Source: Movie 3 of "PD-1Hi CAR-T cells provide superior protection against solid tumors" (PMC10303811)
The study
The authors make CD8 T cells carrying a chimeric antigen receptor (CAR) against human HER2, sort them by surface PD-1 (top and bottom 20%), and compare the two groups in tests of T cell function.

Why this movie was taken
It is a 3D migration assay. HER2-CAR T cells and a spheroid of HER2+ BT474 human breast cancer cells are mixed in 50% Matrigel. The T cells carry CellTrace dyes (FarRed or Violet), shown in false colour: PD-1 high green, PD-1 low red. The methods mention no dye on the spheroid, and no label in the frame shown points to it. The blue signal is not explained. The movie opens with a title card, followed by a single panel. Brightfield and fluorescence images were taken every 60 s with a 10x objective; the printed clock appears to be hours:minutes and reads 07:57 at the end. A scale bar is drawn without a readable value.

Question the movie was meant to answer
How do the two groups of CAR-T cells move and distribute relative to the tumor spheroid over time?

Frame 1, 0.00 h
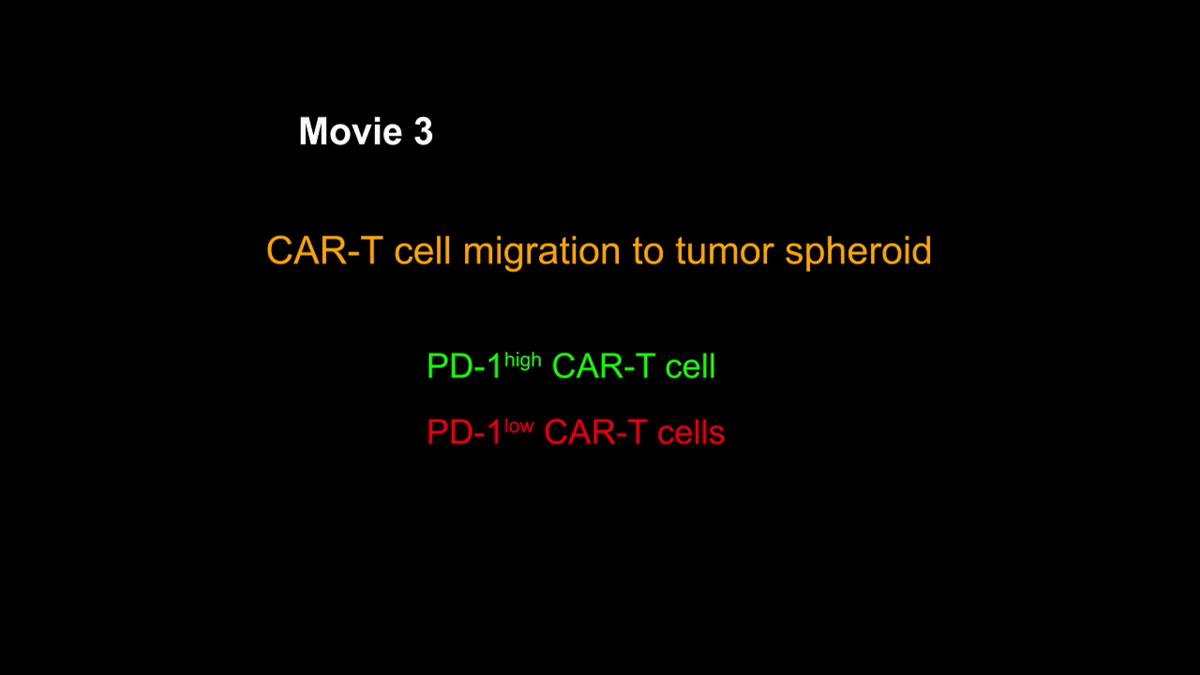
The system pairs human CD8 T cells with a spheroid of HER2+ BT474 breast cancer cells, embedded together in 50% Matrigel. Each T cell carries a chimeric receptor that binds HER2 directly, without peptide-MHC, and signals through T cell activation pathways. In other work, T cells crawl through such gels in an amoeboid way: actin pushes the front, myosin II squeezes the rear, and the cell threads through pores with little adhesion. Antigen contact usually slows or stops the cell, so it can build a synapse and release perforin and granzymes. The CAR senses HER2 only on contact, so approach from a distance would need random search or soluble cues such as chemokines.

PD-1 rises after T cell activation and, when bound by ligand, dampens signalling, so high PD-1 can mark either recent activation or exhaustion. CellTrace dyes report which sorted group a cell came from, not its current PD-1 level. The experiment asks whether the PD-1 high and PD-1 low groups differ in motility, arrival and retention at the tumor.

No cells are visible yet: this frame is a title card naming the two groups. Its phrase "migration to tumor spheroid" states an expectation, and the starting distribution remains unknown.

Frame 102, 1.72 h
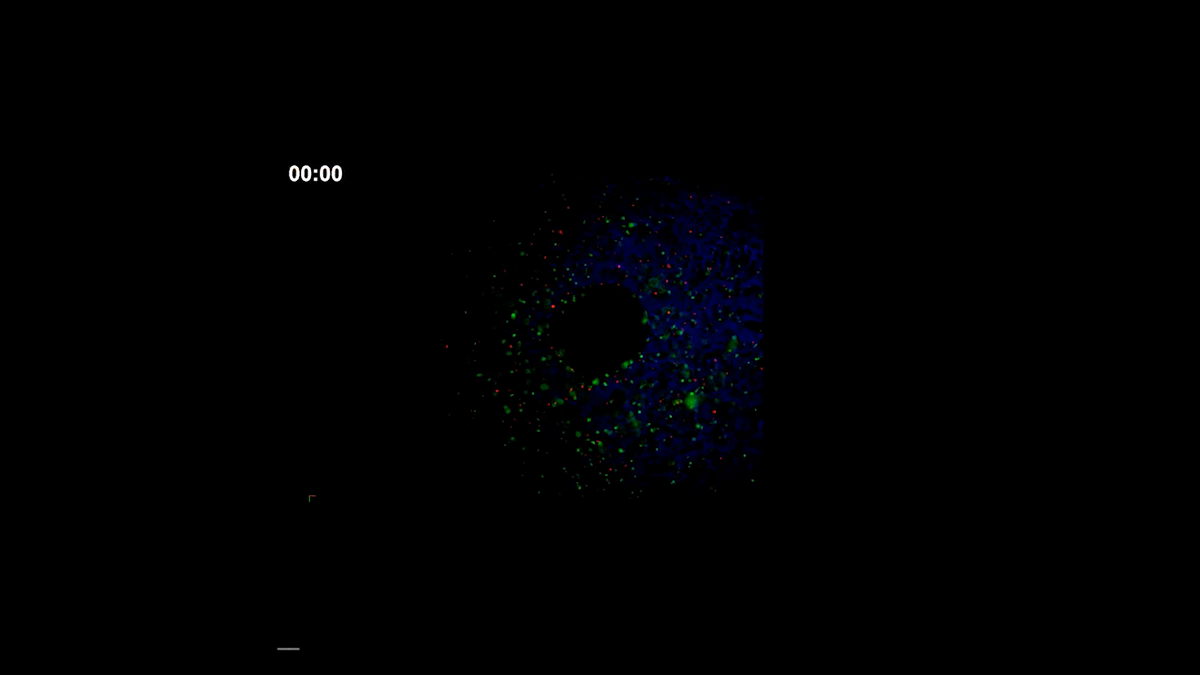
At the clock's zero, the CAR-T cells are spread through the gel around a rounded, dye-free region that is probably the BT474 spheroid: unstained, compact and not yet infiltrated. Both sorted groups surround it, and a few cells already lie at its rim, mostly PD-1 high with some PD-1 low. Because this is the first time point, those contacts could come from mixing or from movement before imaging, so they are the baseline and not evidence of homing. Dense tumor tissue could also hide labelled cells above or inside it.

PD-1 high cells look more numerous here, and some form larger, blurred patches that may be T cell clusters or cells out of focus. Unequal dye brightness or seeding could give the same impression, so later comparisons need each group's change from this start. The unexplained third signal lies in the surrounding gel, mainly on one side, and not in the dark region, so it does not appear to mark the spheroid.

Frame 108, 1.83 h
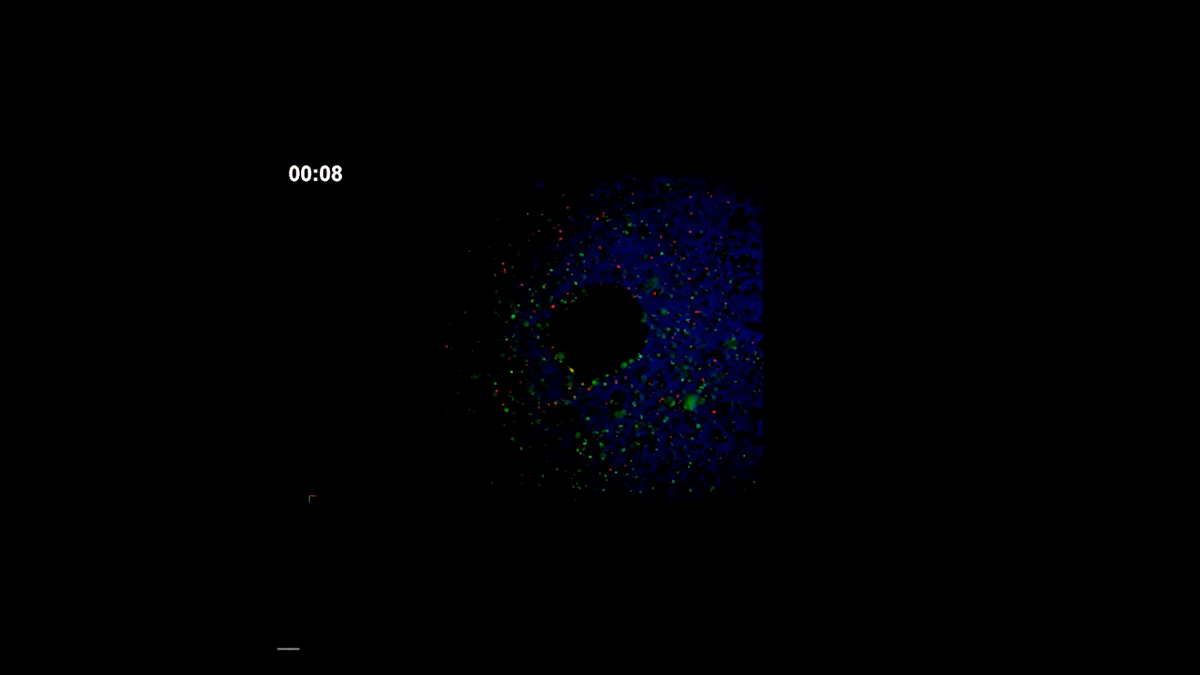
Within the first eight minutes the CAR-T cells are already a mixed population of movers and stayers, with no clear net shift of either group toward the tumor. Several PD-1 low cells and the largest PD-1 high patches hold their places, while many smaller cells of both groups change position or newly appear in the surrounding gel. Crawling could produce this, since T cells in other gels cover several micrometres per minute, but cells entering the focal plane would look similar. The stationary cells may be unpolarised, trapped in dense matrix, dying, or, at the rim, held by CAR–HER2 contact.

At one edge of the spheroid, the two groups' signals increasingly overlap, probably because a PD-1 high and a PD-1 low cell meet or lie one above the other. The spheroid keeps its outline and shows no labelled cells inside. The unexplained signal strengthens and extends farther around the spheroid without visible cell transport, so it is not evidence of migration.

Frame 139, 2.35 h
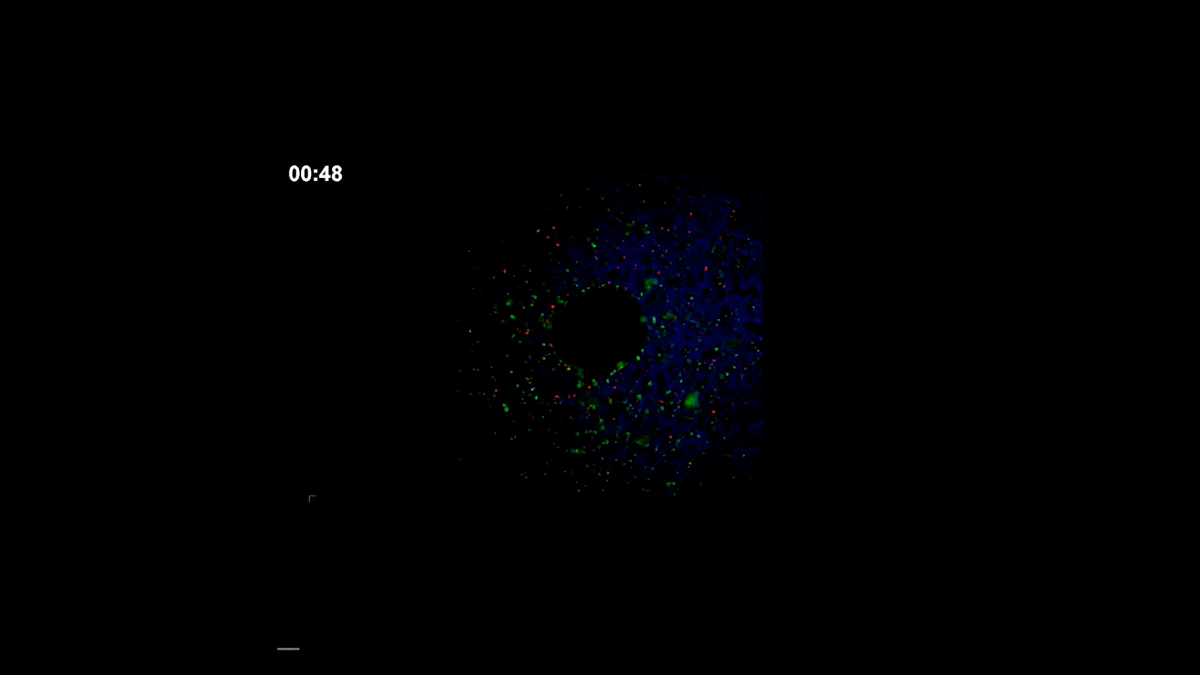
Both CAR-T groups are beginning to line the spheroid surface. Over these 40 minutes cells form a thin, beaded row along the upper rim, where few lay before, and a more continuous one along the lower rim. PD-1 high cells make up most of it, but PD-1 low cells join the upper row from about 00:30 and hold there. In-focus spots on the rim rise from about 19 to 24 for PD-1 high and from 9 to 13 for PD-1 low, so both gain in similar proportion; PD-1 high cells dominate because about twice as many were visible in the gel from the start. The gradual build-up fits cells crawling in at random and being held by CAR–HER2 binding. Chemokine guidance could add to this, but no coordinated inward stream is visible.

Away from the tumor, many small cells of both groups change position, while the largest PD-1 high patch and some PD-1 low cells stay put. The bright two-group overlap noted earlier weakens, although a PD-1 low spot remains at that lower-left rim, so the two cells probably met only briefly or lay one above the other. No labelled cells appear deep inside the spheroid, and its size is roughly unchanged, so neither infiltration nor tumor breakdown is evident.

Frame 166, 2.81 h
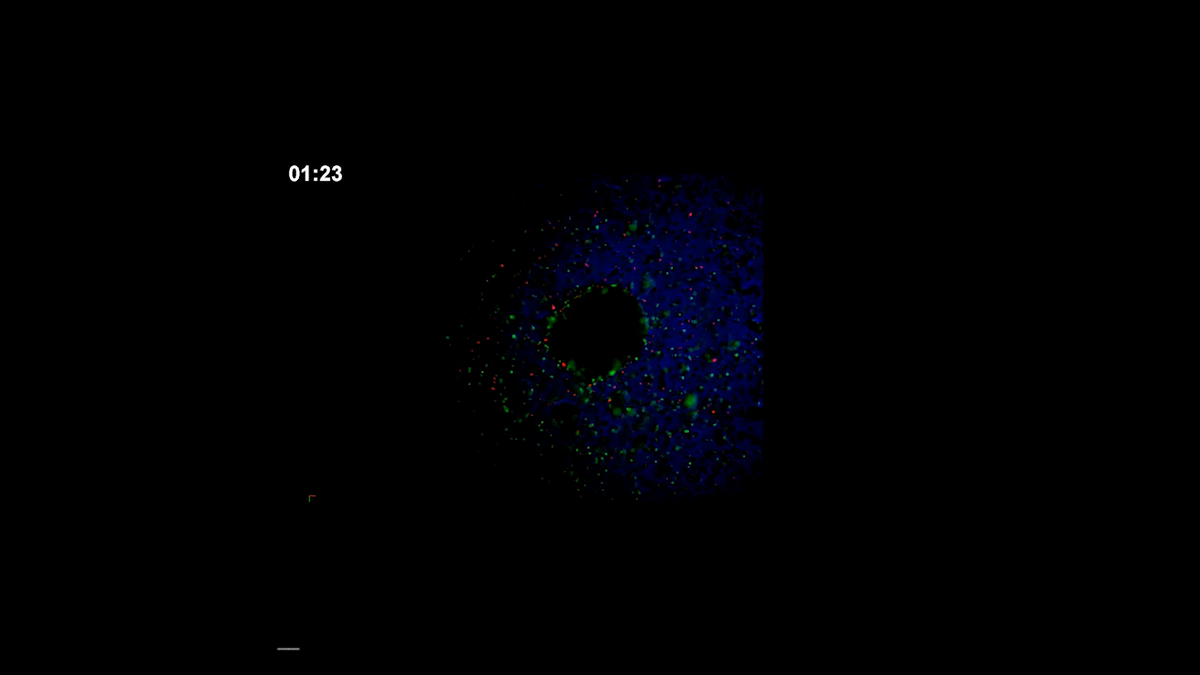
The rim is turning from a sparse single row of CAR-T cells into a thicker, partly clustered cuff. PD-1 high cells persist along the upper and lower edges, and by 01:23 their signal forms broader patches on the left, right and lower rim. Continued arrival with CAR–HER2 retention would produce this slow, lasting build-up. In other tumor spheroid work, engaged cytotoxic T cells recruit more T cells by secreting CCL3 and CCL4, and CAR-T cells also signal to each other to converge (PMC7669268); that could contribute here, but I see no directed stream, and defocus may broaden the patches.

PD-1 low cells keep gaining at the rim too, modestly: their row along the top extends down the upper left edge, and a few brighter ones hold position on the left and lower left for many minutes. PD-1 high cells still dominate the rim in number. Many gel cells keep relocating, while the largest distant PD-1 high patch stays put. The spheroid core remains free of visible label, with no clear shrinkage.

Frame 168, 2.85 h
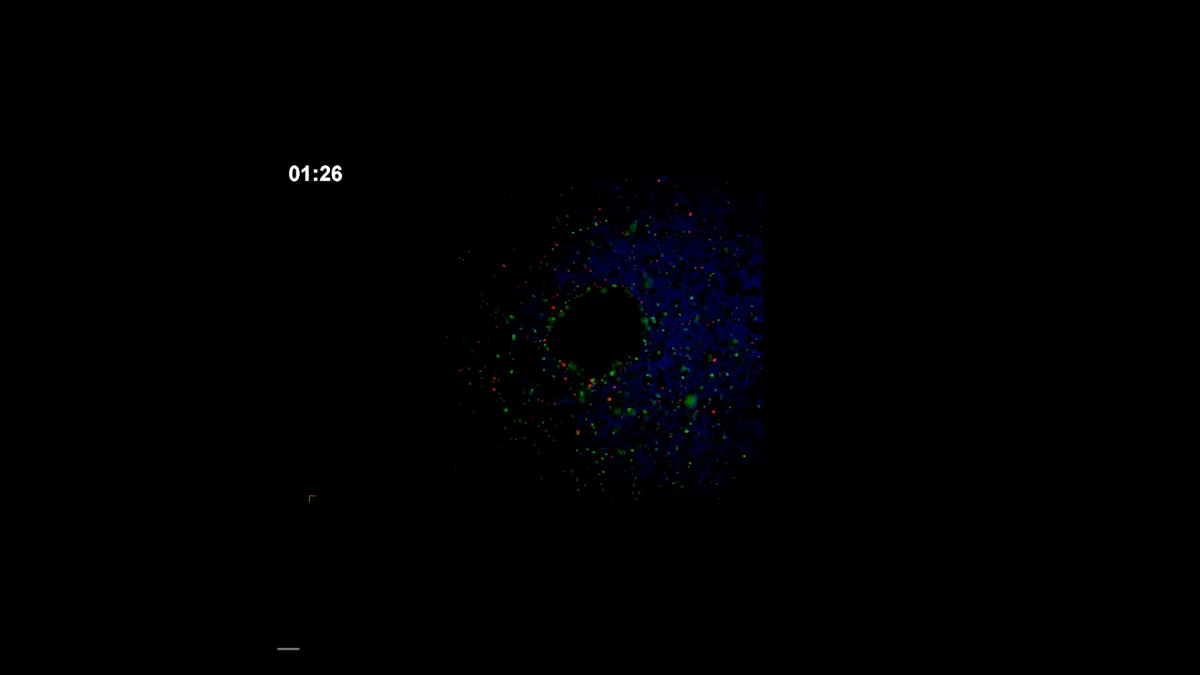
The CAR-T cuff holds its place over these three minutes, as expected if CAR–HER2 contact keeps cells at the tumor surface. PD-1 high cells still dominate the rim. Brighter PD-1 low cells stay on the left and lower left, and small ones persist along the upper rim, so their modest gain was not a one-frame flicker.

The broad lower-rim PD-1 high patches now look smaller and more granular. Detachment of whole clusters would be unusually fast, so a focus change is more likely, and the last note's "thicker cuff" was probably partly blur.

Just below the spheroid, overlapping signals of both groups become stronger, and another mixed spot farther out stays in place. Cells of the two groups may be touching there, or lying at different depths. The unexplained signal dims while many cells keep their positions, so it again does not track migration. I see no label inside the spheroid and no change in its outline.

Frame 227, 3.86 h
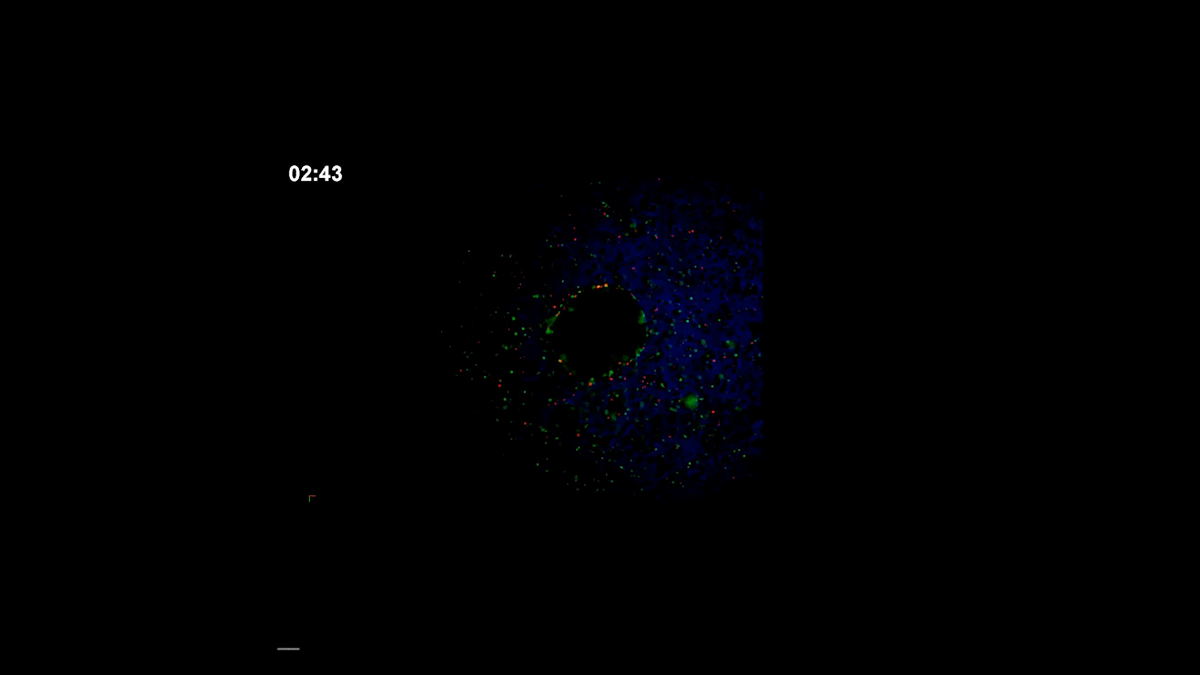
The tumor surface is changing from a mainly PD-1 high lining into a more mixed one, as PD-1 low CAR-T cells now accumulate there proportionally faster. PD-1 high cells occupy the rim throughout these 77 minutes, including a lasting cluster on the left, but their rim signal grows only by about a tenth. PD-1 low signal on the rim grows by about a third: it holds along the top and upper left, and becomes clearer along the lower right by 02:30 to 02:43. Both groups carry the CAR, so either can be held by HER2; the later PD-1 low gain could reflect slower search or simply fewer cells.

At the top, PD-1 low cells gather and overlap strongly with PD-1 high signal from about 02:31 to the end of the interval. The cells may be touching or stacked on the curved surface, so this lasts long enough to be more than a passing coincidence but does not prove a pairing.

In the surrounding gel, the number of in-focus PD-1 high cells hardly changes, at about 145, while PD-1 low cells fall from about 74 to 58 and some diffuse PD-1 high patches fade. The largest distant patch stays. The spheroid keeps its size, with no label visible in its core, so accumulation remains peripheral.

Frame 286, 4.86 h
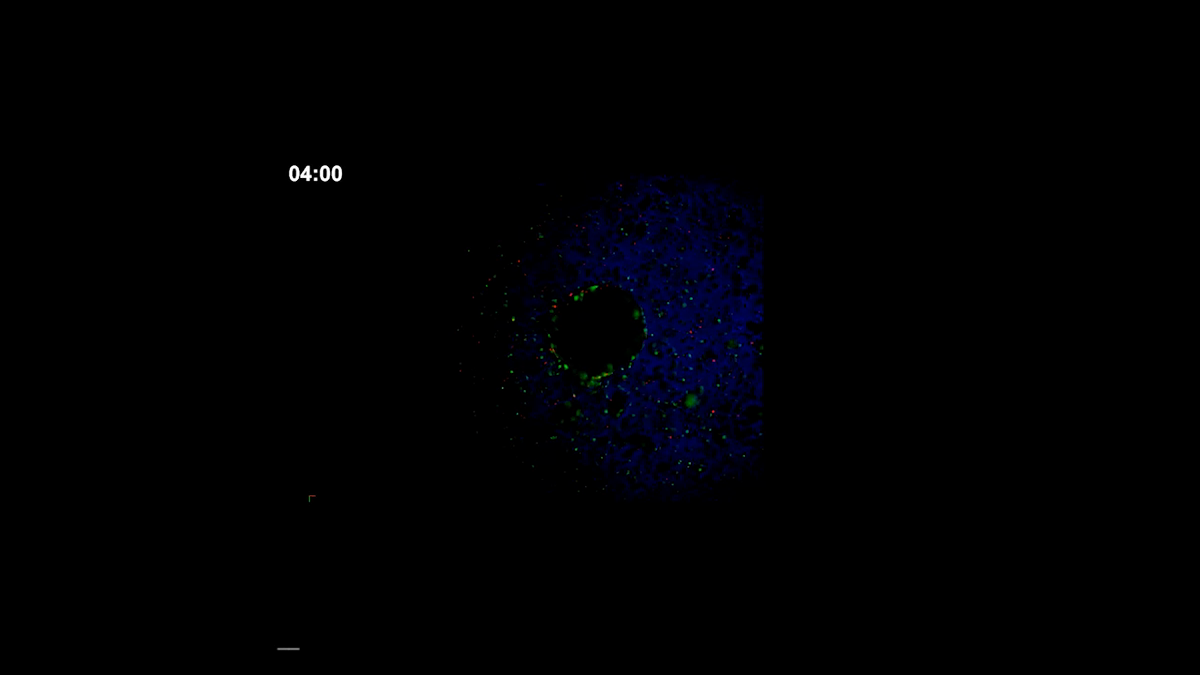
PD-1 high CAR-T cells are consolidating into clusters on the tumor surface, while PD-1 low cells keep a looser, spaced row. A PD-1 high cluster builds on the lower rim by 03:09 and persists to 04:00, and another forms at the upper left from about 03:22, as cells from the top slide toward it along the rim. The left-hand cluster breaks into smaller spots by 03:47, so clusters turn over while the cuff as a whole endures. CAR–HER2 retention, probably with T cell–T cell adhesion after activation, could produce such clumping.

PD-1 low cells keep a beaded row along the top until about 03:45, after their strong overlap with PD-1 high signal there weakens, and others hold at the upper left and left. A PD-1 low streak also lies along the lower rim beside the cluster around 03:20 and again by 04:00. Their total rim signal still falls by about a third from its peak, so the mixed lining is partly receding.

In-focus gel cells drop sharply, PD-1 high from about 155 to 98 and PD-1 low from 58 to 40. Stationary PD-1 high cells keep their brightness, so dye dimming cannot explain the PD-1 high loss; recruitment to the tumor or movement out of focus can. One PD-1 high patch lies just inside the right edge, possibly above or below the curved tumor, so infiltration remains unproven. The spheroid keeps its size.

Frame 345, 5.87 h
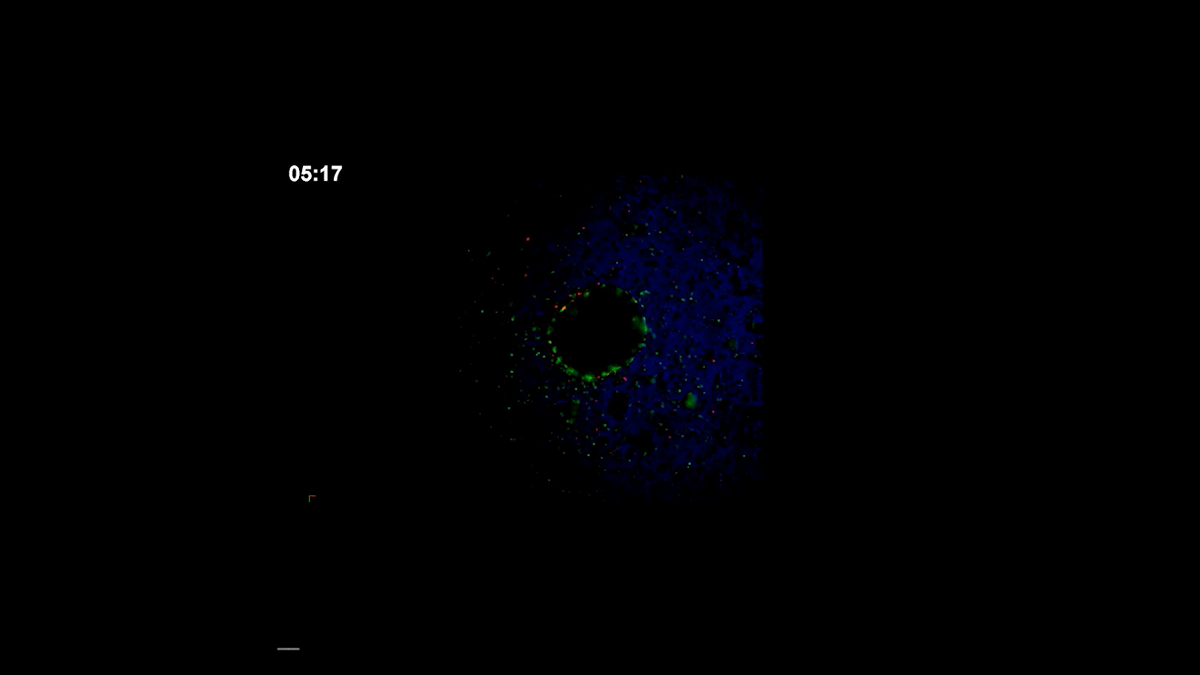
PD-1 high CAR-T cells now line the tumor surface almost all the way round, partly because cells crawl along it. One leaves the upper-left cluster and travels along the top rim toward the right, covering about a third of the spheroid's width in roughly half an hour from 04:35. Such sliding on HER2-bearing tumor cells, plus new arrivals, can fill the gaps. The lower cluster stays large until about 05:10, then by 05:17 looks like a nearly continuous beaded row, and the upper-left cluster loosens; a change this late and fast may partly be a focus shift.

PD-1 low cells hold at several sites. They persist at the upper left, where several form a short row by 05:17, and they lie along the lower rim beside the PD-1 high cluster for most of the interval. At the lower left a PD-1 low signal moves a short way along the rim from about 04:00 to 04:28, overlapping PD-1 high signal as it goes, which could be two cells travelling together or stacked. So CAR–HER2 contact seems to hold both groups at the tumor without stopping either.

The patch inside the right edge persists and broadens but stays beside the rim, and the core remains free of visible label. The spheroid keeps its size, so neither deep infiltration nor tumor loss is evident.

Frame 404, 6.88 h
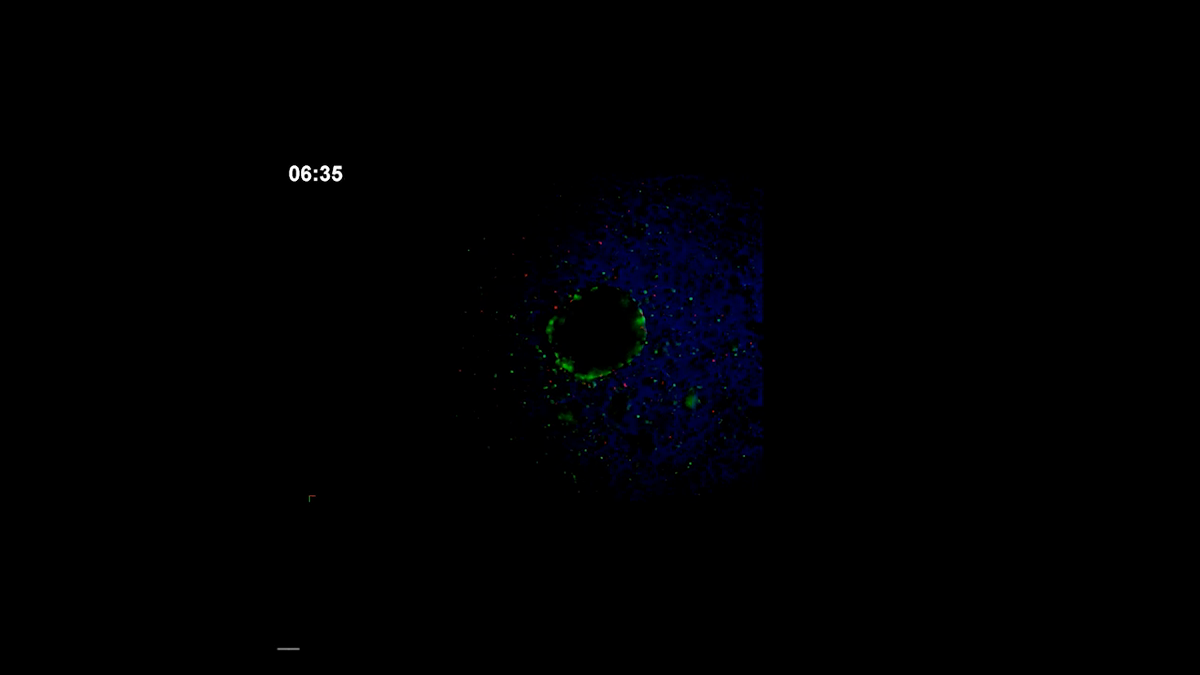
PD-1 high CAR-T cells are thickening the cuff again, this time along broad arcs. From about 05:45 their signal merges along the lower rim, and by 06:35 wide bands cover the left, lower and right edges, while the top keeps only a thin, beaded row. Their rim signal reaches its highest so far, over two and a half times the start. Because the bands build over several time points and last, continued arrival with CAR–HER2 retention is likely. Activated T cells also enlarge and adhere to each other in other work, which could help fuse the row, though defocus would look similar.

PD-1 low cells hold sites on the rim without increasing overall. They stay at the upper left until about 06:20, and along the lower rim from 05:30 until about the same time, before both become faint. From about 06:10 another PD-1 low signal lies on the upper-right rim and slides slowly down the right side, still in contact at 06:35. Individual cells may change during these periods, but the sites are occupied for tens of minutes, so PD-1 low cells are not merely brushing past.

Diffuse PD-1 high signal reaches inside the right and lower edges and now covers about 7% of the interior, up from about 4% at 05:17. This could be shallow entry or cells on the curved surface. The core stays unlabelled and the spheroid keeps its size.

